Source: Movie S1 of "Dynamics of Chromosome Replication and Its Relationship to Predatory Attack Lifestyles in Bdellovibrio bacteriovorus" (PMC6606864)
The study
Bdellovibrio bacteriovorus is a small bacterium that enters the periplasm of other Gram-negative bacteria and grows there; the invaded, rounded prey is called a bdelloplast. The authors film single predators on E. coli prey under an agarose pad to follow the DNA replication machinery (replisome).

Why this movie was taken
To track one predator from entry into its prey, so that its two poles (the pilus-bearing, invasive pole and the flagellar pole) can be told apart. The predator strain is HD100 DnaN-mNeonGreen/PilZ-mCherry. Red is PilZ-mCherry, a label of the predator cytoplasm; green is DnaN-mNeonGreen, the sliding clamp, used as a replisome marker; overlap looks yellow. Grey is bright field; the prey has no fluorescent label. Single merged panel, one frame per minute, printed clock from -44 to 66 min. Zero is bdelloplast formation in the paper's figures, presumably here too. Scale bar 1 µm.

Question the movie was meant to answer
How is the predator oriented during and after entry, and where and when, if at all, does the DnaN signal change within it?

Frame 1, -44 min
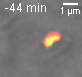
Bdellovibrio is a small, curved predator that alternates between a non-growing attack phase and growth inside another Gram-negative cell. In other work, it attaches to prey by its pilus-bearing pole, squeezes through the outer membrane into the periplasm, and leaves the cytoplasm intact at first while the prey rounds into a bdelloplast. It then digests the prey, elongates as a filament and copies its chromosome several times before dividing. DnaN, the sliding clamp, tethers polymerase to DNA. Free clamps spread through the cytoplasm, whereas clamps loaded at an active replisome gather into a compact focus, so the movie can show whether, when and near which pole replication begins.

Here, 44 minutes before bdelloplast formation, the predator is probably still in attack phase. PilZ-mCherry fills one short, bent cell about 1.5 µm long, with no sign of filamentous growth. DnaN-mNeonGreen occupies much of that cell as two broad, unequal, joined lobes, which fits unloaded clamp better than a tight replisome focus, although the saturated overlay could hide a focus. The lobes might reflect exclusion by a compact nucleoid, but that is a guess. The unlabelled E. coli is barely resolved, so neither attachment nor the identity of either pole can be established yet.

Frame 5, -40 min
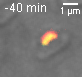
The predator is staying put beside a prey cell, probably held there before entry. The E. coli now shows as a rod roughly 2.5 µm long, with the predator lying lengthwise against its flank. Free-swimming Bdellovibrio covers tens of micrometres per second in other work, yet this one shifts only about 0.2 µm in four minutes. Attachment would explain that, but so could trapping under the agarose. The prey's clearer outline is probably a focus change, and its rod shape gives no sign of rounding. Because the predator lies side-on, its pilus-bearing pole still cannot be identified.

PilZ-mCherry shows no elongation. DnaN-mNeonGreen remains spread along the cell, and its two lobes vary from minute to minute, ending as a more even band. Unloaded clamp moving through the cytoplasm fits this better than a stable replisome, and the changing lobes weaken my earlier guess of exclusion by a compact nucleoid. Replication has not visibly begun.

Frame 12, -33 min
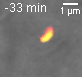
The predator is still outside its prey and probably still in attack phase, held beside the E. coli but not rigidly. Its curved body reverses its bend within a minute of the last note: the concave side had faced the prey, and now the convex side does, an arrangement that largely persists to -33 min. A curved cell rolling about its long axis would look like this, so the predator is probably not glued along its whole flank. A tether at one pole would allow such rolling, but so would loose confinement under the agarose. Neither pole is visibly pressed into the prey, and the E. coli is still a rod when its outline sharpens at -34 min.

PilZ-mCherry shows no lasting elongation, and DnaN-mNeonGreen remains a broad band, consistent with unloaded clamp. The PilZ-only rim switches sides between frames, more likely because of movement or misalignment between exposures than because a fixed region excludes clamp. Replication still has not visibly begun.

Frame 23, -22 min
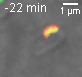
The predator is still outside the E. coli, rocking beside it rather than entering. Its convex side faces the prey for most of the time to -23 min, apart from a near-straight pose at -30 to -29 min and another, bent slightly the other way, at -24 min. A curved rod seen with its bend pointing along the viewing axis would look straight, so these interruptions fit rolling about the long axis, and the return to the same pose means it rocks rather than turning steadily. Between -23 and -22 min it flips within a minute: it is now arched with its concave side and both poles toward the prey, and has slid about 0.3 µm along the flank toward one prey end. A further roll could do this, but so could a brief release and re-landing. Probably it is loosely or reversibly held, although agarose confinement remains possible. Neither pole can be named invasive, and the prey is still a rod of about 2.5 µm.

DnaN-mNeonGreen favours one half at -28 min, the opposite half at -25 min, and is even in between and again by -22 min, so no stable replisome is evident. A DnaN signal without PilZ appears at the field edge at -22 min, perhaps another predator that moved between exposures.

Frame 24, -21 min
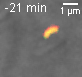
The predator has paused in its arched pose, with its concave side and both poles still toward the E. coli. The rolling and sliding of the previous minutes do not visibly continue: its position and curvature are nearly the same as at -22 min. A stable grip on the prey would hold it like this, but one quiet minute cannot separate attachment from agarose confinement, and neither pole is visibly entering. The prey's outline is fainter, probably from focus, with no evidence of rounding.

DnaN-mNeonGreen still fills most of the PilZ-mCherry-labelled cell, as expected for unloaded clamp. A sliver of DnaN beyond PilZ at the pole nearer the middle of the prey is probably slight movement between exposures; it is too thin and new to call a polar replisome. The DnaN signal at the field edge is gone within a minute, which fits the earlier guess of another, motile predator but does not prove it.

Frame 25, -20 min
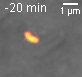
The predator has not yet committed to a fixed attachment site. Within a minute its centre moves about 1.3 µm, toward the opposite end of the prey from its earlier slide, and its long axis turns by about 70°. It had lain along the flank; now it sits across the prey's long axis, with one pole facing the faint E. coli outline. This rules out a stable whole-flank grip and weakens the idea that the pause at -21 min was firm attachment or tight confinement.

A cell swinging on a sliding polar tether could produce this, but so could brief release and re-landing, perhaps driven by the flagellum. The end-on pose suits pole-first attachment, known from other work, yet contact is unresolved and the poles cannot be matched across the jump, so the invasive pole remains unnamed. No entry or prey rounding is visible.

DnaN-mNeonGreen still fills most of the PilZ-mCherry-labelled cell. Its slightly stronger prey-facing half is within earlier fluctuation, not evidence of a replisome.

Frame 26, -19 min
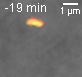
The predator is still moving freely over its surroundings and has not settled on an entry site. In one minute its centre moves a further 1 µm or so, apparently away from the faint E. coli outline, while its long axis turns by roughly 25° and its bend reverses, so the concave side now faces the prey. Both poles are displaced, by about 0.7 and 1.1 µm, so neither acted as a fixed pivot. That weakens the polar-tether reading of -20 min and favours release and repositioning, probably by flagellar motility in the thin film under the agarose, although passive drift or a long, slack pilus tether remains possible. Neither pole can be named, and no entry or prey rounding is visible.

DnaN-mNeonGreen still runs along most of the PilZ-mCherry-labelled cell, with no replisome focus. The PilZ-rich rim keeps its direction in the field even though the cell's bend has flipped, which supports exposure misalignment rather than a region that excludes clamp.

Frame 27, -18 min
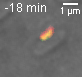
The predator has come back to its prey, so the excursion of the last two minutes was a short detour rather than a departure. Within a minute its centre moves about 1.1 µm and its long axis turns by roughly 50-60°, leaving it lengthwise beside the E. coli flank again, near or overlapping the cell's edge. This return makes "moving freely" at -19 min too strong: a slack pilus tether, or reversible contact with repeated re-landing, would explain it, though confinement in the thin film under the agarose could also keep the predator nearby. The side-on pose still hides which pole is invasive. The prey, clearer again probably through focus, remains a rod of about 2.5 µm, so nothing indicates entry.

DnaN-mNeonGreen looks weaker, and one predator end now shows mostly PilZ-mCherry. Movement between exposures or a tilt out of focus could produce both, so this single frame is not evidence of clamp loss or replisome assembly.

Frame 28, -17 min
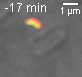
The predator has left its prey again, so the contact suggested at -18 min, if real, was reversible and did not commit it to entry. Within a minute its centre moves about 1.1 µm off the E. coli flank and its long axis turns by roughly 70°. Its nearer pole now lies about half a micrometre from the prey's edge. The uncovered flank is straight, with no visible bulge or rounding, so the predator was beside or above the prey, not inside it. Repeated departures and returns fit reversible probing, known in other work to precede irreversible attachment. A slack pilus tether is still possible, as is confined swimming under the agarose; the poles cannot be matched across this jump.

DnaN-mNeonGreen is bright again along most of the PilZ-mCherry-labelled cell, including both ends. The weaker, uneven signal at -18 min was therefore probably movement or tilt, not clamp loss, and no replisome focus has formed.

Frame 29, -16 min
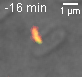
The predator is back at its prey, this time pole-first. Its centre moves about 0.8 µm toward the E. coli and its axis turns by roughly 40-45°, leaving it steeply across the flank, off-centre toward one prey end. One pole overlaps the prey outline by perhaps 0.3 µm. That suits attachment through the pilus-bearing pole, known from other work, making this pole the candidate invasive one. Overlap in projection could equally mean it rests on top of the prey, and earlier contacts were reversed within a minute. Only persistence here would indicate commitment. The prey is still a rod with no visible rounding, so entry is not established.

DnaN-mNeonGreen is stronger in the prey-side half and extends slightly past PilZ-mCherry at that tip, while the outer end is PilZ-rich. A shift toward the prey between exposures would produce this offset, and a similar imbalance at -20 min did not last, so it does not show a replisome assembling at the prey-side pole.

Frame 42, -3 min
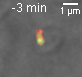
The predator has now committed to this prey and is probably entering it. Its prey-side pole stays within about 0.3 µm of the same flank site from -16 to -5 min, while the body leans from about 75° to about 55° off the prey's long axis, mostly in one swing of the outer pole between -11 and -10 min. That persistence and pivoting fit a firm polar attachment, so the candidate from -16 min is now the likely invasive pole, and the outer, trailing pole is probably flagellar.

The E. coli is still a rod at -5 min and clearly rounder at -4 min, before the predator has moved inward. Only in the next minute does the whole predator shift about 0.3 µm inward, to lie along the rounded margin by -3 min, as expected during entry, although projection cannot prove it is in the periplasm. Prey wall relaxation thus begins while the predator is still outside. In other work, predator endopeptidases cut peptidoglycan crosslinks, and E. coli starts to round about two minutes before the predator crosses the wall (PMC3276566).

DnaN-mNeonGreen favours the invasive half at -8, -7, -5 and -3 min, but is nearly even at -10, -6 and -4 min and still broad, so no stable replisome is established.

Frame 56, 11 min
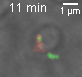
The predator has probably completed entry and is now lodged in the bdelloplast. Between -3 and -2 min it advances a further 0.4 µm or so, invasive pole first, then stays along one side of the prey through 11 min. Meanwhile the prey margin becomes nearly circular, about 2.2 µm across, and encloses the predator, as expected if prey wall relaxation is complete and the predator lies in the periplasm beside the still-intact protoplast. It shows no clear elongation, so filamentous growth is not yet evident.

DnaN-mNeonGreen is roughly even at -1 and 1 min, but favours the trailing, probably flagellar half from about 2-3 min through 11 min. This reverses the earlier invasive-half bias, and without a compact focus it does not establish a replisome. Both labels weaken steadily, perhaps from bleaching, and faster during entry.

A second predator carrying both labels appears about 1 µm from the bdelloplast at 10 min, on the trailing-pole side, and by 11 min a DnaN-bright cell, probably the same one, lies against the opposite side, about 3 µm away. The fan of PilZ-mCherry beside the resident is probably that newcomer swimming past during the exposure, not growth.

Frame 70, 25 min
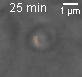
The predator stays lodged in the bdelloplast and is probably in the lag between entry and growth, when known work has it remodelling its gene expression and starting to digest prey cytoplasm. It keeps to the same side of the rounded prey, curving along the margin at 23 min as a periplasmic cell would. PilZ-mCherry shows no elongation: the visible cell is about 1.1 µm long at 18 min, 1 µm at 23 min and 0.75 µm at 25 min, an apparent shortening that probably reflects faint signal, tilt or focus.

DnaN-mNeonGreen favours the trailing half through 16 min, then is faint and patchy, with no half favoured for long, so that bias was temporary and no replisome is evident. Fading of both labels suggests bleaching or defocus rather than specific clamp loss. The prey's brighter interior and shifted outline at 23-25 min could mean bdelloplast movement, but focus change prevents reading them as digestion.

The outside predator is gone by 12 min without entering. Rounded, invaded prey resists a second entry in other work (PMC3276566), although one passing cell cannot show that here. The PilZ fan vanishes in the same minute, which fits that cell's motion and rules out growth; a slight PilZ spur at 13 min is gone by 14 min.

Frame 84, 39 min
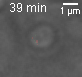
The predator remains lodged along the same side of the bdelloplast, probably still in its pre-replicative lag, with no sign of filamentous growth or a replisome. At 26, 30 and 32 min it reaches about 1.0-1.1 µm and follows the prey margin, so the 0.75 µm seen at 25 min was indeed incomplete signal, not shrinkage. The bdelloplast stays round and close to its former size, so the prey envelope appears to be holding while the predator probably starts to digest its contents, though digestion itself is not visible.

DnaN-mNeonGreen jumps between the two halves from one minute to the next: it favours the invasive half at 28, 30 and 32 min and the trailing half at 29, 31 and 34 min. That fits weak signal from unloaded clamp near the limit of display, not a stable replisome. By 39 min both DnaN and PilZ-mCherry are reduced to scattered specks. Their joint loss favours bleaching or defocus over specific clamp loss. Lower protein levels inside prey are less likely, because another predator of this strain, imaged every 5 min, keeps bright PilZ in its bdelloplast well past this age. Predator death cannot be inferred.

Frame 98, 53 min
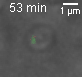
The predator is still in place along the same side of the bdelloplast, perhaps now building up sliding clamp before replication. DnaN-mNeonGreen reappears as a patch by 40-41 min but flickers until 50 min, falling to a few specks again at 42, 44, 47 and 49 min. Such minute-to-minute changes suggest that these near-losses, including the one at 39 min, are weak signal moving in and out of focus; bleaching alone would not reverse. From 51 min the signal is stronger and stays. PilZ-mCherry is by then reduced to specks, so DnaN outweighs it. New clamp synthesis could cause this, but so could faster mCherry bleaching or display scaling.

At 51 and 52 min DnaN runs about 1 µm along the prey margin, matching the predator's earlier length, so filamentous growth is still not evident. By 53 min it occupies a patch about 0.6 µm long, midway along that track rather than at either end. This is a candidate for clamp gathering at a replisome, but it is broad, only just formed, and resembles earlier short-lived patches.

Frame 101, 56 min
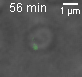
The predator may now be assembling its first replisome near one end of its cell, inside the still-round bdelloplast. The candidate at 53 min did not last: by 54 min DnaN-mNeonGreen is spread in pieces along about 0.9 µm of the prey margin, and at 55 min it is still an elongated band. Within the next minute it gathers into a compact patch roughly 0.4 µm across, about half a micrometre from the 53 min patch, leaving only specks along the rest of the track. Clamp loading onto DNA would concentrate it this way, but a tilt of the predator or noisy signal could also do so, and one frame cannot show persistence.

Relative to the bdelloplast centre, the patch lies within about 0.15 µm of where the invasive pole came to rest after entry, and about 1 µm from the trailing pole's site. Because the predator has kept to the same arc of the margin, this is probably the invasive end, unless it turned end over end during the dim minutes. Such a site would agree with other work, in which DnaN first gathers at the invasive pole (PMC10294633). PilZ-mCherry is too sparse to outline the cell, so elongation cannot be judged.

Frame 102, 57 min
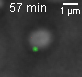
The predator has probably assembled its first replisome, because the DnaN cluster persists and tightens rather than dispersing as earlier patches did. DnaN-mNeonGreen stays within about 0.15 µm of its 56 min site at the bdelloplast margin, now as a round, brighter spot roughly 0.35 µm across, and the specks along the rest of the track are gone. Clamps loaded repeatedly at a fork, drawn from the diffuse pool, would give this pattern. It is the first signal here to look like a true replisome focus.

The focal plane shifted in the same minute, turning the prey into a bright blur, so part of the sharpening may be optical and the blob's smaller size is not prey shrinkage. A single PilZ-mCherry speck lies about 0.8 µm away, which would suit a focus near one cell end if it is real signal. That end still matches the invasive pole's resting place. Elongation cannot be judged, and two frames are short proof of persistence.

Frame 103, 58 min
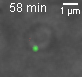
The predator's first replisome now looks established. DnaN-mNeonGreen holds a round, compact focus for a third consecutive minute, within about 0.05 µm of its 57 min position, and the focus is somewhat brighter. Continued clamp loading at active forks would produce this, since clamps left behind on newly made lagging-strand DNA add to the cluster, though better focus could also explain the gain. The prey has returned from a bright blur to a faint ring about 2 µm across, so the bdelloplast is still round. Because the DnaN focus stays compact through that focal change, the optical explanation I raised at 57 min is weaker.

Two PilZ-mCherry specks lie 0.65-0.75 µm away along the same margin, near the previous minute's speck. Their recurrence makes real predator cytoplasm more likely and supports a focus near one cell end, probably the invasive one from its place on the margin. Whether the cell has begun to elongate still cannot be determined.

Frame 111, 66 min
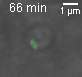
The predator's replisome persists near one cell end, then its DnaN signal extends inward along the cell. DnaN-mNeonGreen keeps its site within about 0.1 µm through 63 min, which strengthens the case for replication. It falls to about half its brightness at 60 min and frays at 61-62 min, but is compact and brighter again at 63 min, so that dip is not disassembly. From 64 min it broadens, by 65 min it stretches toward the PilZ-mCherry specks, and by 66 min it forms a dimmer band about 0.8 µm long with two weak lobes roughly 0.35 µm apart. Its summed signal at 65-66 min is close to that of the 58-59 min focus, so clamp is redistributed rather than lost.

Two replication forks separating, or a replisome shifting toward midcell, could produce this. In a smaller prey species, however, a second DnaN focus appeared only about 31 minutes after the first (PMC10294633), so ten minutes would be early. The lobes are faint and new, clamp release or cell tilt remains possible, and a second replisome is not established.

PilZ-mCherry recurs on that same inner side until 65 min, supporting a focus near one cell end, probably the invasive one. The bdelloplast stays round, and the DnaN band fits within the predator's earlier length, so there is no clear filamentous growth.

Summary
Bdellovibrio hunts as a non-replicating attack cell, then grows and copies its chromosome inside prey. From -44 to about -17 min, this predator stayed outside a rod-shaped E. coli, rocking, sliding and repeatedly leaving and returning. DnaN-mNeonGreen was spread through the cell, as expected for unloaded clamp. From -16 min it stayed attached by one pole. The prey rounded between -5 and -3 min, probably as predator enzymes relaxed its wall, and the predator moved about 0.7 µm inward between -4 and -2 min. It then lay inside the outline of the round bdelloplast, probably in the periplasm. A second predator passed close by at 10-11 min but did not enter.

A lag of nearly an hour followed, without clear elongation, while both labels dimmed, probably mainly from bleaching, and DnaN patches came and went. DnaN was stronger from 51 min and gathered at 56-57 min into a compact focus near one cell end, probably the first replisome. The focus largely persisted until 63 min, then spread into a band about 0.8 µm long by 66 min. The movie ends before clear filamentous growth or division.

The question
Largely answered. Orientation during entry is fairly clear: from -16 to -5 min one pole stays within about 0.3 µm of one site on the prey flank while the body leans over, and that pole leads inward, so it is probably invasive and the outer pole flagellar. Afterwards the predator keeps to one arc of the bdelloplast margin. DnaN clearly changes: diffuse before entry, biased to the trailing half for about a quarter of an hour after entry, faint and shifting during the lag, compact at 56-63 min, extended at 65-66 min. Once drift of the bdelloplast is removed, the focus lies within about 0.15 µm of where the invasive pole came to rest, and about 1 µm from the trailing pole's site. The first replisome is therefore probably at the invasive pole, as reported for this species in other prey (PMC10294633). The dim frames, especially 39 min, leave an end-over-end turn possible, so this movie alone does not prove it.

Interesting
First, the predator appears to probe reversibly, leaving and revisiting its prey from -20 to -16 min. This could be pilus-mediated testing before commitment. I am moderately sure of the movement, but not of its cause. Fast imaging of labelled pili and flagella, or pilus retraction mutants, would test it.

Second, the prey is visibly rounder at -4 min, before the predator shifts inward. Wall relaxation therefore seems to start while the predator is still attached outside, in line with earlier time-lapse in which E. coli began to round about two minutes before invasion and finished as entry ended (PMC3276566). I am fairly sure of the order at one-minute resolution, less sure of the predator's depth. Labelled prey periplasm and peptidoglycan, filmed faster, would show where the wall first loosens.

Third, the focus spreads into two weak lobes about 0.35 µm apart at 66 min, with little loss of total DnaN signal. Separating forks could do this, as could a replisome moving toward midcell, clamp release or tilt. In a smaller prey species the second focus came about 31 minutes after the first (PMC10294633), so ten minutes would be early. My confidence is low. Longer imaging with a second replisome protein and a labelled origin would distinguish them.

